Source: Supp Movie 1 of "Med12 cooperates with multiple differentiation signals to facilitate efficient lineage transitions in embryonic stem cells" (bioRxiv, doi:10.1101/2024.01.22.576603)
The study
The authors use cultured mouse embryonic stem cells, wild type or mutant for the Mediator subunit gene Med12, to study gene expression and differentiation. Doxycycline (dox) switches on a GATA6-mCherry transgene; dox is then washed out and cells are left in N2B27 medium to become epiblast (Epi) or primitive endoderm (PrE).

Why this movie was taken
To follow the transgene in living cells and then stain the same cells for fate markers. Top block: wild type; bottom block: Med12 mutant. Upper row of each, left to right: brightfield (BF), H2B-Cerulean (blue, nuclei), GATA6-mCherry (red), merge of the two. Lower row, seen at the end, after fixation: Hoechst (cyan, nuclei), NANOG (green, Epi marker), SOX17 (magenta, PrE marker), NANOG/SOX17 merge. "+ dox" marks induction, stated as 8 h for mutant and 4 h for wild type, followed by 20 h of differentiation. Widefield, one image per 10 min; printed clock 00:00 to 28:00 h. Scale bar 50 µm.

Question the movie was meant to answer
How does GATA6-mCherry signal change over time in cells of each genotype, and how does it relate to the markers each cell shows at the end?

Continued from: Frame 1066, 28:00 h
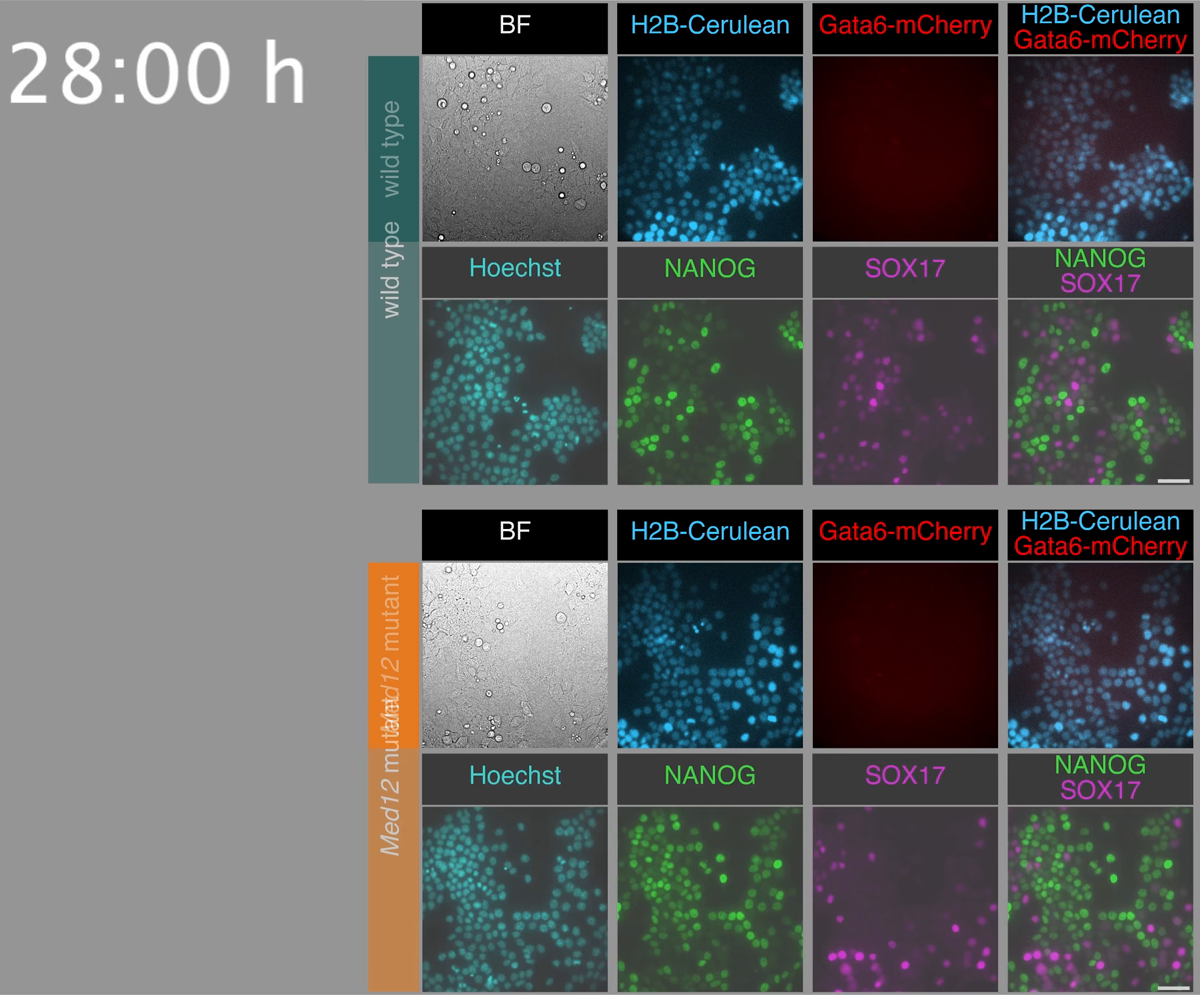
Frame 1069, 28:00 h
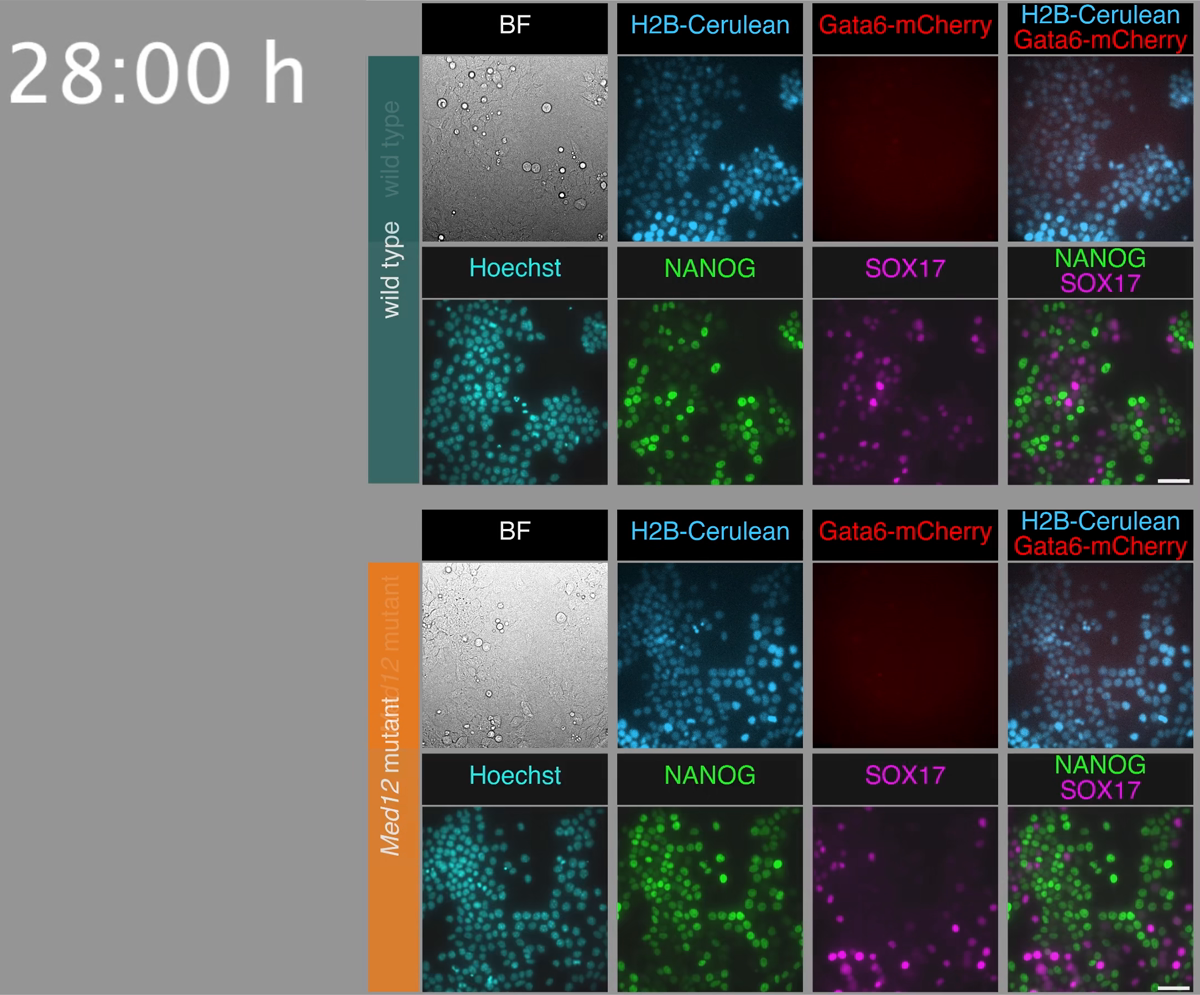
No biological time passes and the live cells do not change. With the stain almost fully faded in, the earlier reading holds: dim wild-type SOX17 stays nuclear and distinct from background, so those cells probably make a little SOX17.

The small wild-type group at the upper right edge is informative. It contains strongly NANOG-positive nuclei beside a few SOX17-positive ones, so cells sharing the same local environment adopted different states. FGF4 from epiblast-like cells acting on neighbours could produce such mixing, but so could unequal GATA6 dose, or cells of different histories coming together.

Small, intensely Hoechst-bright bodies between the two larger wild-type colonies show no strong NANOG or SOX17. Two may be the daughters of the rounded pair seen near this spot at the end of live imaging, their transcription factors having left condensed chromatin; the others could be dying cells, so none should count as uncommitted. In the mutant, strong SOX17 beside broad NANOG still suggests fewer cells committing, but only tracking each nucleus back could separate GATA6 dose from responsiveness.

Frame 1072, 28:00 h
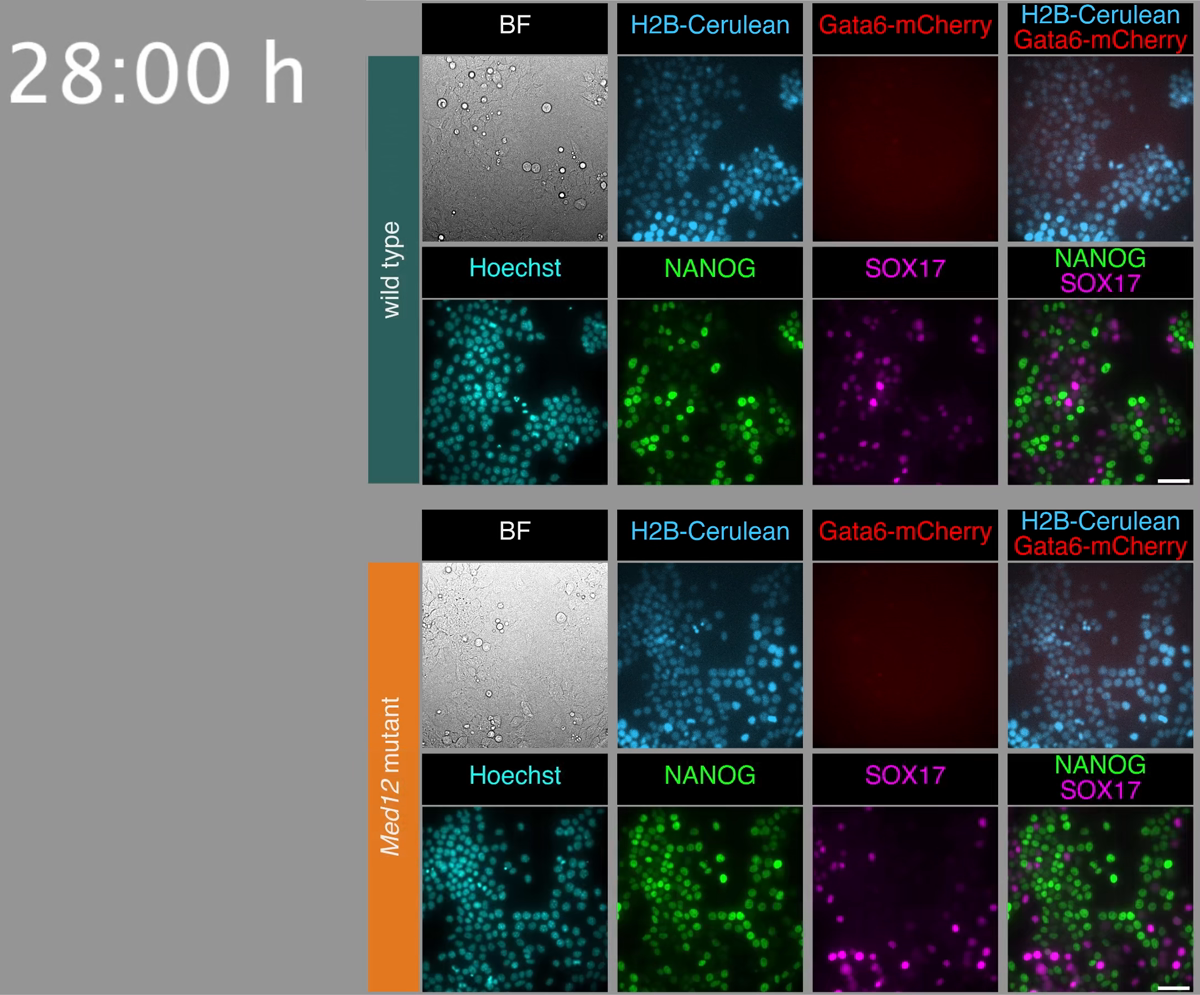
No biological time passes and the cells do not change; the stain has only reached full contrast, so this is the final readout. In both genotypes a transient GATA6-mCherry pulse, undetectable for the last several hours, has left mixed populations. Clear NANOG and clear SOX17 almost never share a nucleus, even between neighbours along the mutant's lower edge, so Med12 mutant cells can also reach opposing states side by side. That outcome is compatible with mutual repression but does not by itself show that one programme represses the other.

Wild-type cells, nearly all of which received the pulse, are SOX17-positive in about a quarter of nuclei, many of them dim, and NANOG-positive in about a third. Mutant cells shift toward epiblast: SOX17 marks about one in six nuclei, more often strongly, and NANOG about half. A smaller GATA6 dose could explain this, as could weaker sensitivity to GATA6; one field per genotype, with nuclei not traced back to their pulse, cannot decide.

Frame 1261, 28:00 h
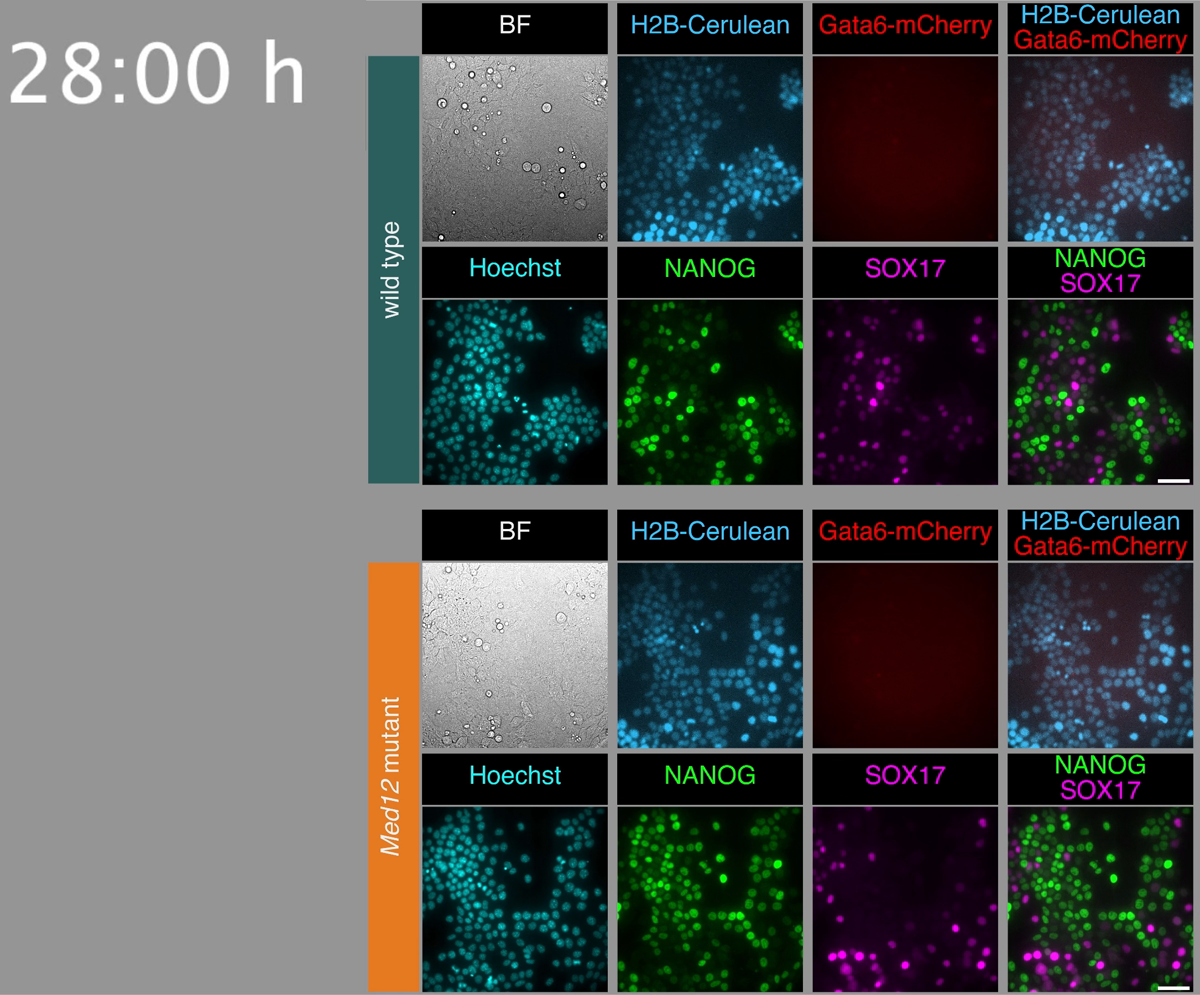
Neither genotype changes here: the clock stays at 28:00 h and the same final live image and fixed stain are held, so the unchanged NANOG and SOX17 patterns say nothing about whether either fate is stable.

The endpoint still answers part of the question. In both genotypes GATA6-mCherry rises in dox and clears within about 10 h of washout, yet SOX17-positive cells are present long after the transgene has become undetectable, so the endoderm state is probably carried by the cells' own regulators. In earlier ES cell work a GATA6 pulse was likewise gone 24 h after dox removal, while a subset of cells expressed endogenous GATA4 and almost none of these kept NANOG (PMC4689219). In this field SOX17 marks fewer nuclei in the Med12 mutant, where the pulse also built up more slowly and reached lower levels despite lasting twice as long.

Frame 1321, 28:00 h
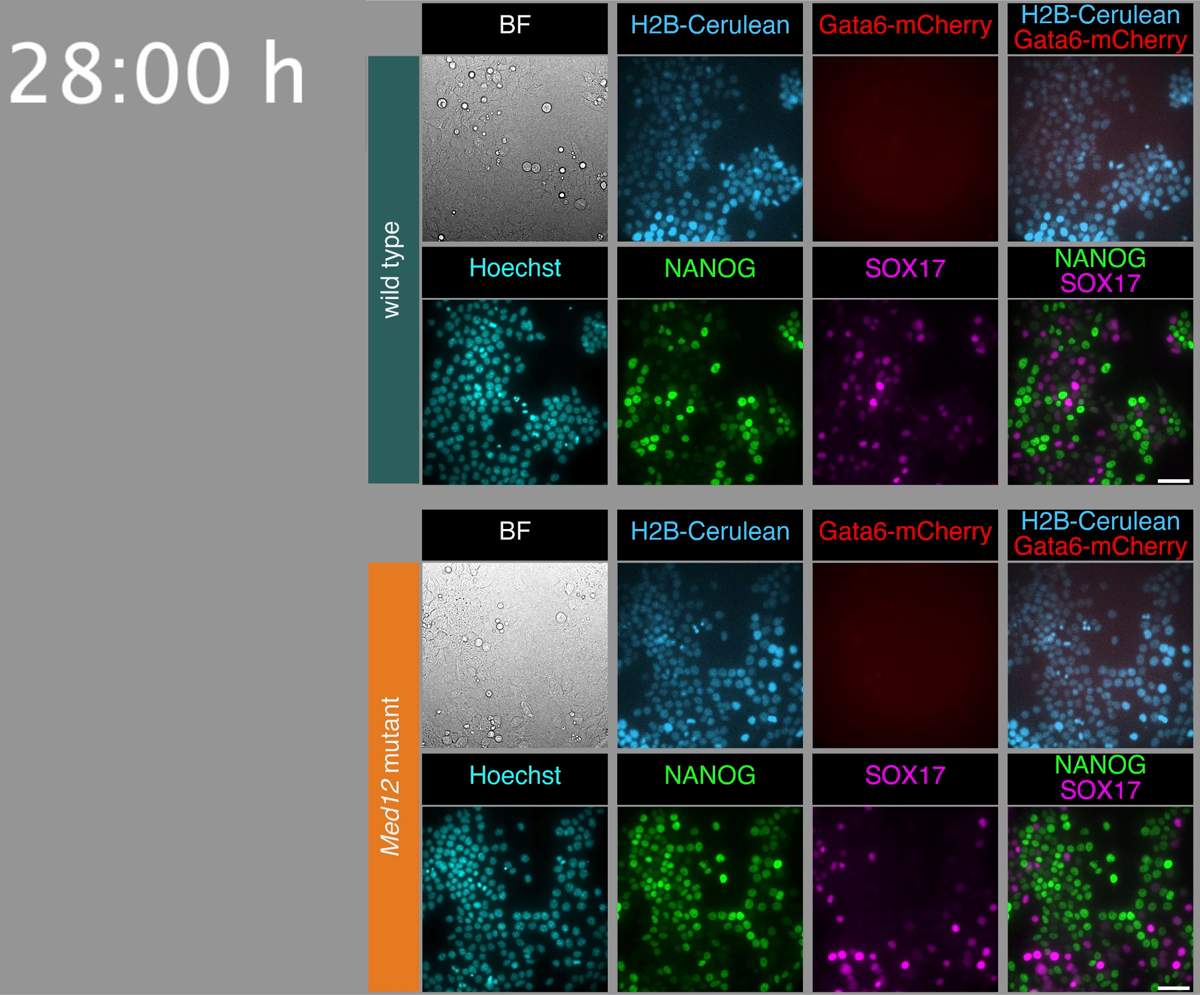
Neither genotype changes: the clock stays at 28:00 h, and the final live image and fixed stain are simply held, with transgenic GATA6-mCherry undetectable and the same nuclei carrying NANOG or SOX17. The held image adds no evidence about fate stability.

A single stain cannot show when SOX17 was made. Cells may still be transcribing Sox17 through their endogenous network, which I think likelier about 10 h after the wild-type pulse faded to near background, or they may partly retain SOX17 protein made earlier. The dim wild-type nuclei fit either rising or decaying SOX17. Med12 mutant cells still show SOX17 in fewer nuclei in this field, but tracing each nucleus back to its pulse is needed to separate a smaller GATA6 dose from a weaker response.

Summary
Mouse embryonic stem cells choose between a NANOG-sustained epiblast programme and a GATA6-driven endoderm programme; in other work, GATA6 represses NANOG and FGF4 couples neighbours. Here a doxycycline pulse supplies GATA6, then the cells' own network must resolve fate. Med12 mutant cells received dox from 00:00 and wild-type cells from about 04:00. Both began to show nuclear GATA6-mCherry after about two hours, by 02:10 in the mutant and 05:50 in the wild type. Wild-type signal then climbed steeply in essentially every nucleus; mutant signal built up slowly and unevenly, reaching about 85% of nuclei and about half the wild-type level after twice the induction. After dox ended just past 08:00, mutant signal eased while wild-type signal rose until about 10:00; both then halved every 2 to 2.5 h, probably mainly through GATA6 degradation. Few mutant nuclei were detectable after 16:00 and few wild-type nuclei after 18:00. Both genotypes kept dividing and spreading, and some loose cells probably died. At 28:00 both contained NANOG-positive and SOX17-positive cells, almost never the same nucleus. SOX17 therefore outlasts visible transgenic GATA6, probably through endogenous regulators, although retained protein is possible.

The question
Partly answered. The live frames show a transient pulse in both genotypes: absent at 00:00, high at 08:00–10:00, fading at 14:40 and undetectable at 23:40. The mutant pulse starts with a similar lag and decays at a similar rate but accumulates more slowly and less evenly. In the stained 28:00 frame SOX17 marks about a quarter of wild-type nuclei and one in six mutant nuclei, and NANOG about a third and a half.

The link to fate is only regional. The larger wild-type colony, brighter in mCherry at 14:40, later holds the strongest SOX17, but also NANOG-positive cells. Without reliable tracking of nuclei, and with one field per genotype, GATA6 dose cannot be separated from responsiveness.

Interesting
1. *Mutant pulse and fate match poorly by region.* Residual mCherry at 14:40 lies mainly in part of the upper colony and the cells below it. That colony ends largely NANOG-positive, with a few SOX17-positive cells at its outer margin, while the strongest SOX17 lies along the lower edge. Some mutant cells may fail to convert GATA6 into endoderm fate, the dose may have been too low, or responding cells may have moved. Low confidence. Track nuclei and compare dose-matched cells.

2. *SOX17 is graded in wild type but often strong or absent in the mutant.* About a third of wild-type SOX17-positive nuclei are strong, against nearly two thirds in the mutant. MED12 might alter commitment threshold or timing, though dose could too. Because FGF4 coupling can buffer fate proportions against GATA dose (PMC8602943), a lower dose need not be the whole explanation. Low to moderate confidence. Use a live endogenous Sox17 reporter and several mutant clones, with Med12 rescue.

3. *Clumps of loose refractile cells with condensed chromatin persist and fragment.* In the wild type one lasts from about 21:40 to 25:50; in the mutant another appears to drift about 110 µm across an open gap between 26:50 and 27:50. Such persistence and drift favour death over mitosis and could bias final fate proportions. Moderate confidence in the events and in death as the main cause. Image a caspase reporter live and stain phospho-histone H3.

